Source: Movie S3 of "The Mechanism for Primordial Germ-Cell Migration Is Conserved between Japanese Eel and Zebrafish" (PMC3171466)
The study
The authors label PGCs in Japanese eel embryos, follow them during development, and transplant single eel PGCs into zebrafish embryos to compare how germ cells of two distantly related fishes behave.

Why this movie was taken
It is a transplantation experiment in which donor and host germ cells carry different colours. One PGC from an eel embryo at somitogenesis, labelled by injecting GFP-nos1 3'UTR mRNA (green), was placed in the margin of the blastodisc of a blastula-stage zebrafish embryo. The host's own PGCs are labelled with RFP-nos1 3'UTR mRNA (red). The living chimera was filmed later in development, in 3% methylcellulose in Ringer's solution at room temperature, on an inverted fluorescence microscope. Single panel, green and red merged. The printed clock runs from 0 to about 3 h over 38 frames, about 5 min per movie frame (the methods state imaging every 2 min). Scale bar 50 µm. The exact host stage and the orientation of the view are not marked in the frames.

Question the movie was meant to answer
How does the transplanted eel PGC behave over time, in position and shape, relative to the host's own PGCs?

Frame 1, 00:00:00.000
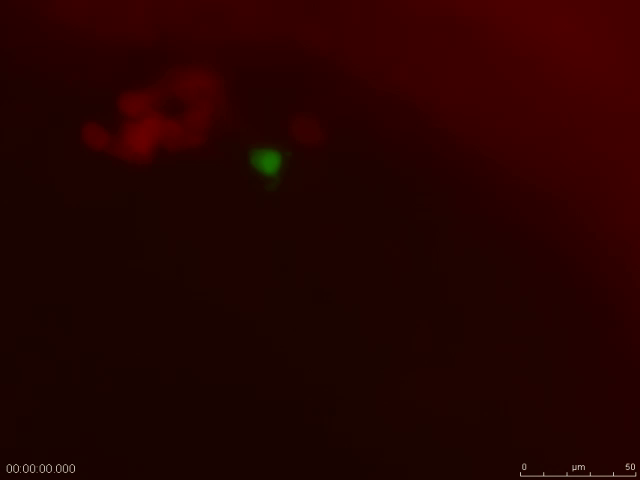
The germ cells of two fishes now share one embryo: a single eel PGC lies beside the zebrafish host's own PGCs, already near them although it was placed at the blastoderm margin. In zebrafish, PGCs inherit germ plasm, and factors in it let nos1 3'UTR transcripts escape the miR-430 repression that clears them from somatic cells (PMC2759513), so the injected reporters persist in the germline. The donor's GFP shows that the eel cell has kept its label, so it is probably alive; persistent GFP is consistent with eel germ cells stabilising this 3'UTR too, but long-lived GFP protein would look the same. The weak, diffuse RFP elsewhere is probably residual somatic reporter or yolk fluorescence.

Zebrafish PGCs are known to crawl with blebs driven by actomyosin contraction, alternating polar runs with apolar pauses, guided through Cxcr4b by Cxcl12a along the path to the gonadal region (PMC8260996). The experiment asks whether an eel cell can read the host's cues and move as host PGCs do.

Most host PGCs here form a cluster about 60 µm across, suggesting they have gathered at an intermediate or final target, with one dimmer, perhaps deeper, cell apart. The eel PGC, about 14 µm wide, sits some 20 µm from both. It is angular, with a faint extension pointing away from the host cells and a tinier projection toward the dim one; these may be protrusions, but one frame cannot show whether it is migrating.

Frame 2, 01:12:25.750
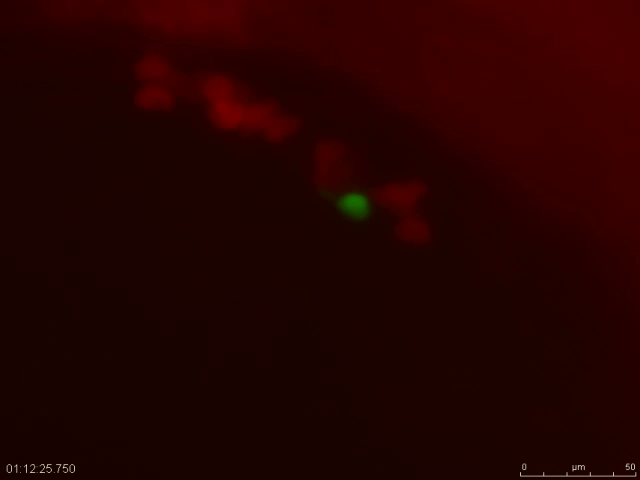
The host germ cells have spread from a compact cluster into a broken row about 150 µm long, and the eel PGC now sits within that row. Its net shift is about 40 µm, or at least 0.6 µm/min, and it lies between a dim host cell and a pair further along. The cluster was therefore not settled at a final target, as I had suggested.

The eel cell's angular outline has become a smooth oval, and its earlier extension is gone. A thin process now points back along its net path toward the dim host cell. It is probably a trailing tail or retraction fibre, though adhesion to a neighbour is possible.

The shared alignment suggests that both species follow the same tissue boundary or guidance cue, perhaps Cxcl12a. However, axis elongation could carry them passively, and embryo rotation could turn a cluster edge-on. The changed spacing argues against simple drift, but does not separate crawling from tissue stretch.

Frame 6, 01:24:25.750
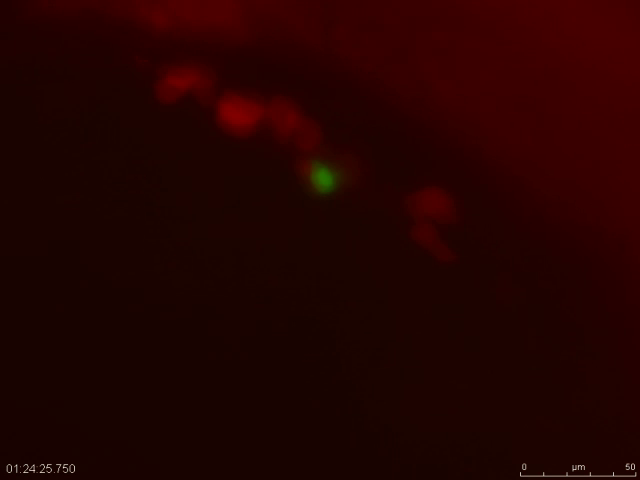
The eel PGC has reversed and is now crawling back along the host row, drawing up against the dim host cell its process pointed to. It travels about 18 µm in 12 min (roughly 1.5 µm/min), stretching into a spindle as its body closes on the process, then shortening to a compact shape. This corrects my reading of the process as a trailing tail: it lay ahead of this move, so it was probably a leading protrusion or an adhesive tether.

Host PGCs on both sides shift the opposite way by about 5–14 µm, widening the gap to the far pair from about 22 to 49 µm. Whole-embryo drift or uniform stretch cannot easily produce this countermovement, so active motility is now the better explanation, probably actomyosin contraction behind an anchored front. Traction from the attached neighbour remains possible.

The host cells also change shape and spacing, and one of the far pair elongates. The eel cell's final rounding may partly reflect tilt or defocus.

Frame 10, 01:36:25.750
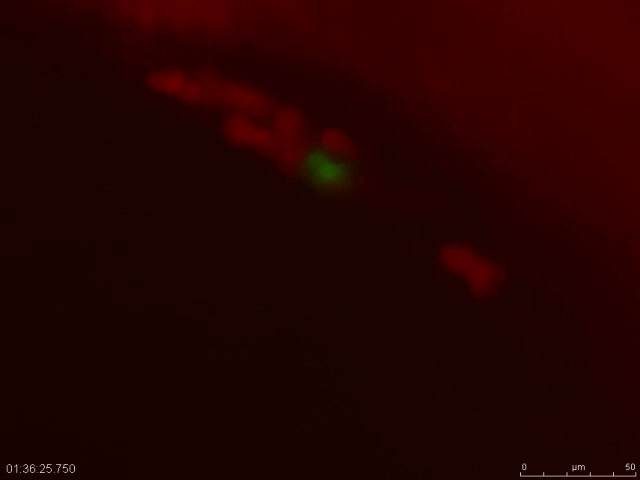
The eel PGC has stopped running and now jostles in place among host germ cells, shifting only about 4 µm in 12 min. It rounds up, then broadens and becomes indented where a host cell abuts it. This could be a tumble-like pause or crowding by neighbours, although its dimming and blurred edge suggest that tilt or defocus contributes to the shape change.

The host PGCs remain active. The neighbour next in the row approaches the eel cell, narrows to a wedge, flattens along its surface and ends up rounded on its far side, moving roughly 1 µm/min. The eel cell is not dragged along, so any adhesion between them is probably weak or transient, which makes traction by a neighbour a less likely cause of its earlier run.

The far pair travels about 27 µm away (over 2 µm/min) while remaining together, reshaping and reorienting. Such unequal movements favour individual motility over shared tissue flow, but do not show that the eel cell follows the same guidance cue.

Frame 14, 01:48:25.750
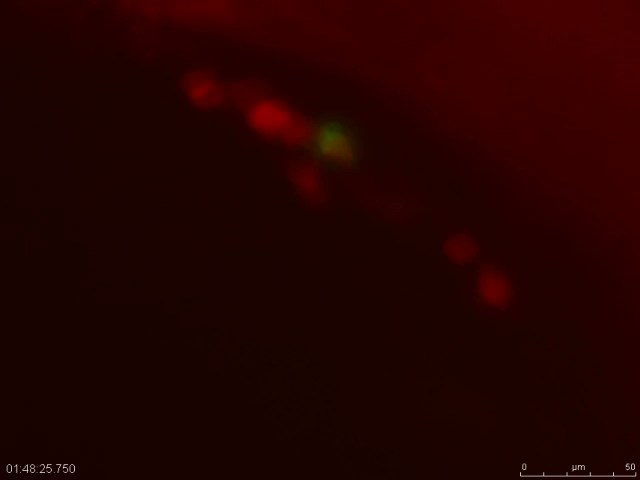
The eel PGC leaves its pause and works its way over or under the host PGC that had indented it, ending superimposed on it. It follows a curved path around the neighbour's flank, changing from a crescent to a compact oval and then lengthening again. It moves about 4-6 µm in every 3 min step but ends only about 13 µm from its start, which fits continuous active crawling around a soft neighbour, though bleb-driven motility is only inferred. That host cell stays within about 4 µm of its place for 9 min, so it does not carry the eel cell; in the last 3 min it shifts about 6 µm the opposite way as the two slide past each other. The mixed GFP and RFP most likely reflects two cells at different depths, not fusion, and the eel cell's blurred outline agrees with a move out of the focal plane.

The host PGCs move toward each other in one region and apart in another. The outermost cell advances about 16 µm inward (over 1 µm/min), two strands merge into an overlapping group, and another cell stretches out past the eel cell's former position. The far pair slows and splits, so its joint travel did not reflect lasting adhesion. Germ cells of both species seem to make loose, short-lived contacts, perhaps while searching locally within a shared cue.

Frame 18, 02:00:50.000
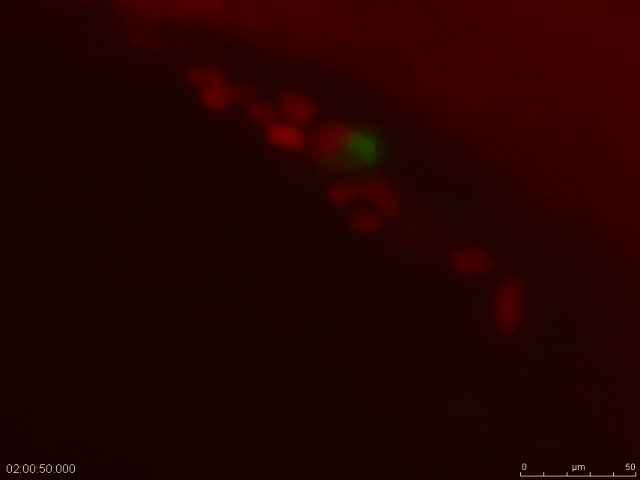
The eel PGC parts from the host cell it had overlapped, confirming that these were two stacked cells rather than a fusion. The host cell moves first, emerging as a wedge, elongating, then turning and curving as it travels about 25 µm away (roughly 2 µm/min). The eel cell stays nearly still for 6 min, then stretches in its direction of travel and compacts again, shifting about 10-13 µm in all. This looks like another pause-and-run cycle, probably powered by cortical contraction.

Meanwhile a second host cell extends from the row and rounds up against the eel cell's rear. It moves the same way, so pushing or a shared tissue drift could contribute; the far pair also shifts 7-10 µm in that direction.

Several host shapes resolve into separate cells. Unstacking is likelier than division, as I see no clear rounding and cleavage. Some "single" cells tracked in earlier notes were therefore probably overlapping cells, making their individual speeds less certain.

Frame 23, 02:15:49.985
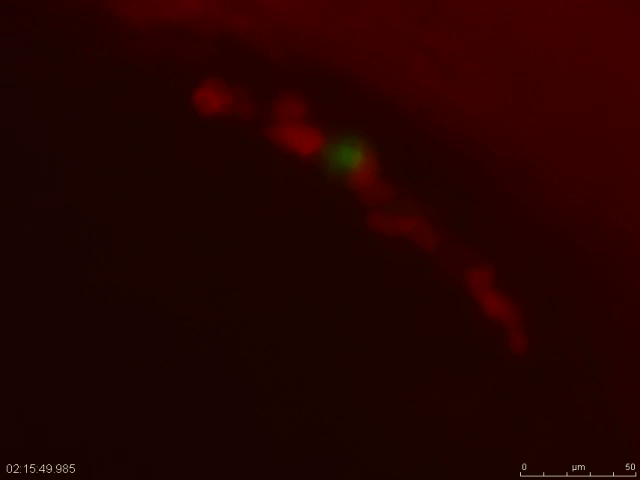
The eel PGC changes direction again and trades places with the host cell that had rounded up behind it. The host cell slides across it, overlapping fully by about 6–9 min, and emerges on the far side after about 20 µm (over 1 µm/min). The eel cell meanwhile extends back along the row, spanning roughly 25 µm, then gathers into a compact body about 8 µm from its start. This is probably a new front forming at the former rear, followed by actomyosin contraction.

Because the host passes by and the eel cell moves the opposite way, pushing and shared drift, which I had left open, now look unlikely.

The host row tightens: three clustered cells flatten into line and the far pair closes up end to end. This suggests germ cells of both species share a narrow corridor, shuttling within it rather than advancing together. A small embryo rotation could exaggerate the narrowing, but would not readily explain the eel cell's stretch and recoil.

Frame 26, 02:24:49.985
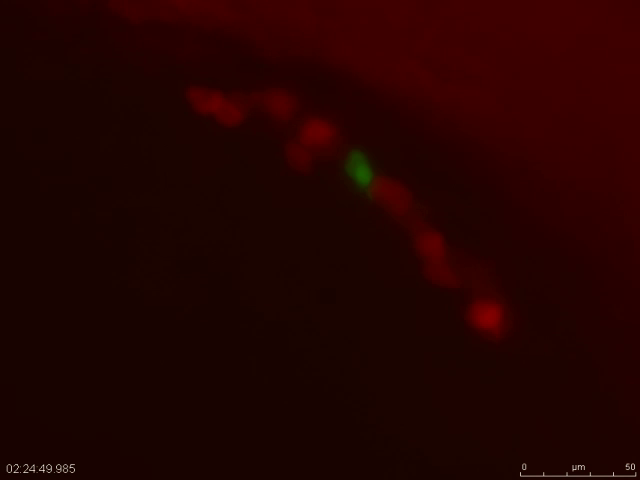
The eel PGC begins another move, following a host cell toward the far pair's end of the row. After hardly shifting for about 6 min, it covers most of its 9 µm net displacement in the last 3 min (nearly 2 µm/min). It narrows from a rounded cell to a spindle tapering to a thin tip against the host ahead, probably a leading protrusion, although sharper focus also helps reveal it.

The host cell that overlapped it slides clear by about 15 µm, and the next host group turns into line and moves the same way. Following could reflect a shared cue or contact. The far group, previously a chain 35-40 µm long, collapses within 3 min into a compact, brighter body, then itself advances about 7 µm along the row over the next 6 min. Stacking probably adds to its RFP signal. Because this group moves in step with the eel cell, tissue drift cannot be excluded here, although the host pair at the near end shifts only about 3 µm, so the row is not moving uniformly.

Behind the eel cell, a dimmer host cell separates from a brighter one, again suggesting unstacking.

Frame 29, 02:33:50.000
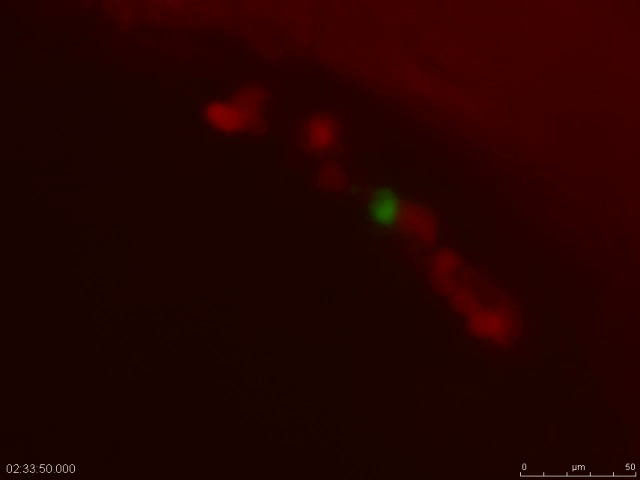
The eel PGC turns its brief move into a sustained run, travelling about 20 µm in 9 min at a steady pace slightly above 2 µm/min. It compacts, lengthens into a wedge and rounds up again, probably by repeated protrusion and actomyosin contraction. A small GFP-positive speck appears behind it and lags as the body advances. This is probably the end of a thin trailing fibre or a shed cytoplasmic fragment, since no connection is visible.

The eel cell stays against the host cell ahead, which travels about 16 µm. Further cells follow the same course and crowd against the nearly stationary far group. Behind, a dim host cell elongates toward the eel cell, accelerates and compacts. This train-like advance is more coordinated than the shuttling I described, and fits a shared cue or contact-following. The neighbouring bright host barely moves and another crosses about 12 µm the opposite way to join the near pair, so the tissue drift left open earlier is unlikely to explain the run.

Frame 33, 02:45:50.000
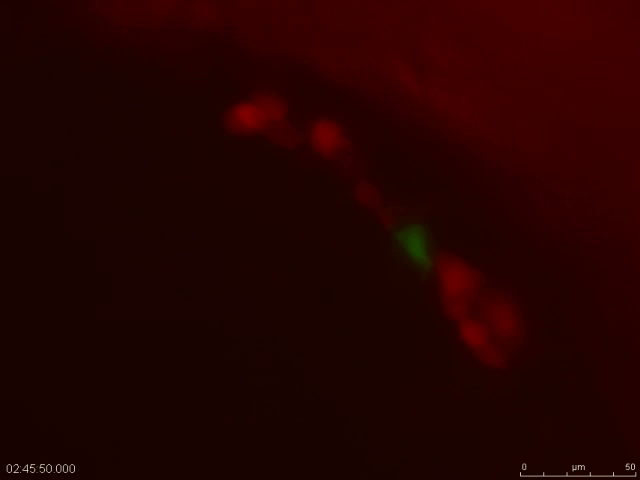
The eel PGC keeps running the same way and speeds up, covering about 20 µm in 12 min as its pace rises from roughly 1 to over 2 µm/min. It changes from round to a wedge with a pointed rear, then to a form tapering forward into a thin GFP-positive process, suggesting that its rear retracts while a new front extends. The GFP speck first advances in line with the pointed rear and is then lost from view, making a retracting trailing fibre likelier than a shed fragment.

The host cell ahead outpaces it, moving nearly 30 µm into the far group, so a gap opens and direct pushing or towing becomes less likely; the thin process could still touch that host. Behind, a dim host cell advances about 17 µm and ends with a thin strand reaching the eel cell's rear. The far cells rearrange around a dark centre, perhaps around a tissue obstacle or an unlabelled cell. The bright host behind moves only about 3 µm, again arguing against uniform drift.

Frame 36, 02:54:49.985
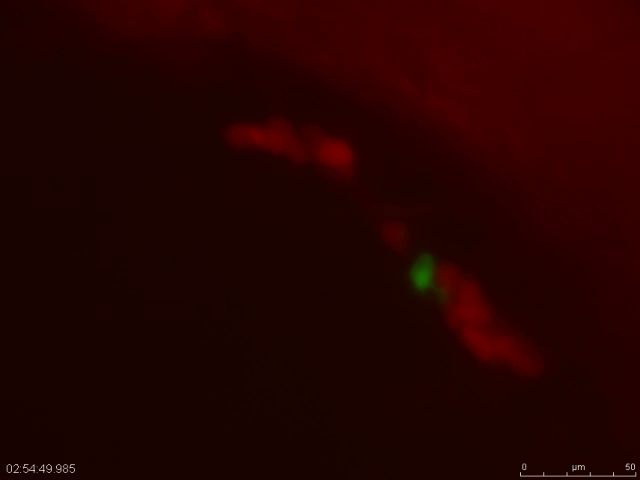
The eel PGC advances about 13 µm in 9 min (roughly 1.5 µm/min) until it closes the gap and lies along the flank of the last host cell in the far group. It stretches toward its thin front, its brightest part then gathers at the leading end with a narrowing rear, and finally it compacts to an oval. It moves fastest, about 2 µm/min, as the front brightens, which fits cytoplasm flowing into a new front, probably driven by actomyosin contraction at the rear. A thin GFP-positive process now reaches along the host, perhaps a fresh protrusion. The brighter GFP more likely reflects compaction and focus than new reporter, because peak brightness rises far more than total GFP.

The dim host cell behind fills the strand it had extended, then slows and rounds up, making that strand a probable leading protrusion. The far group's dark centre closes as its cells form a chain, so the obstacle I suggested now looks more like a transient gap.

The near host cells also line up and shift about 10 µm partly the same way, the far group shifts about 6 µm, and the edge of the diffuse RFP moves a few µm toward the row. Shared drift or a small rotation may therefore supply up to half of the eel cell's displacement, though not its change of shape.

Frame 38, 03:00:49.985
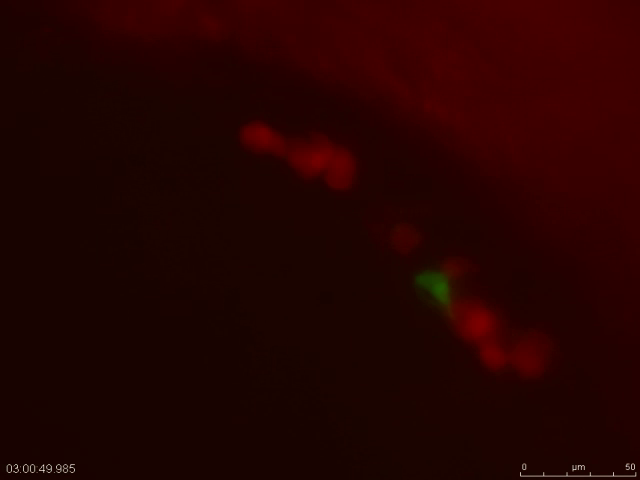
The eel PGC keeps reshaping and edges on toward the far group, slipping past the dim host cell it had drawn alongside and pointing toward the brighter one beyond. It advances about 8 µm in 6 min, but the near group, the dim follower and the far group all shift about 5-6 µm in a similar direction, so only about 2-3 µm is movement relative to its neighbours and the rest may be shared drift. Its oval body first broadens into the thin GFP-positive process, then becomes a wedge tapering to the bright host cell. Drift cannot explain this reshaping: the body fills the process, so it was a leading protrusion, as I suggested, probably filled by cytoplasm driven forward by cortical contraction.

Host chains in both groups resolve into rounder, separate cells, perhaps pausing together, though a focus change could sharpen them all.

Over the 1 h 48 min filmed every 3 min, after one isolated starting frame, the eel PGC reshaped, reversed and advanced among host PGCs within one row. This supports active, host-like motility, probably using compatible cues, but the movie does not identify the cue or show a final gonadal destination.

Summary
Germ cells of two species remain motile within one zebrafish embryo. Nos1 3'UTR reporters persist in PGCs, so GFP marks the eel donor and RFP the host's own. At 0:00 the eel PGC lies beside a host cluster; by 1:12 the host cells form a broken row with the eel cell inside it, and the intervening path is unfilmed. From 1:12 to 2:16 the eel cell shuttles: it reverses (1:12–1:24), jostles in place (1:24–1:36), curves around and overlaps a host cell and later separates (1:36–2:01), then trades places with another (2:01–2:16). From about 2:16 to 3:01 it travels roughly 68 µm toward the far host group, averaging about 1.5 µm/min. It repeatedly rounds, elongates and fills its forward process. In zebrafish PGCs, actomyosin contraction drives blebs and Cxcl12a guides migration (PMC8260996); similar machinery probably acts here, but neither was visualised. Between 2:25 and 2:43 the eel cell covers about 32 µm while the bright host cell behind it ends within about 1 µm of its place, so that run is not drift. After 2:43 host cells at both ends of the row shift the same way by about 9–16 µm, against 28 µm for the eel cell, so shared drift probably adds to the last part.

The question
The transplanted eel PGC stays among the host PGCs, changes shape repeatedly and moves along the same row, first back and forth and then mainly one way. The movie answers this descriptive question clearly for one cell. The 0:00, 1:36, 2:16, 2:34 and 3:01 frames show its changing position; 2:34 and 3:01 contrast its round and tapered shapes. Reversal (1:12–1:24), exchange with a host cell (2:01–2:16) and the run past a stationary host (2:25–2:43) support active motility. The movie only partly shows host-like behaviour: it does not identify the guidance cue, resolve blebs, exclude drift late in the run or show arrival at the gonad.

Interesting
First, PGCs of both species realign from a cluster into a narrow row parallel to the edge of diffuse RFP signal. A tissue boundary or Cxcl12a stripe could confine them. I am fairly sure of the alignment, but not of its cause; an altered view could contribute. Imaging tissue landmarks in 3D with a Cxcl12a reporter, then depleting Cxcl12a or eel Cxcr4, would test this.

Second, eel and host cells overlap, exchange places and later travel in a train. Their contacts may be loose yet still guide following. I am fairly sure contacts are transient, but unsure they steer migration. Ablating the host cell ahead, or transplanting into PGC-depleted hosts, would separate contact from shared guidance.

Third, the eel cell extends thin processes, one about 8–9 µm long that lasts at least 3 min (1:12–1:15), and a GFP-positive speck trails it at about 2:31–2:37. Zebrafish PGC filopodia average 3–4 µm and last under a minute (PMC4397908), so these may be a different structure. In the study's companion movie of an eel PGC in a zebrafish embryo, a strand ending in a bright bead trails the cell and the link sometimes fades from view, so the speck here is probably the tip of such a fibre, though shedding is not excluded. Confidence is moderate. Fast confocal imaging with membrane and F-actin reporters could distinguish these.

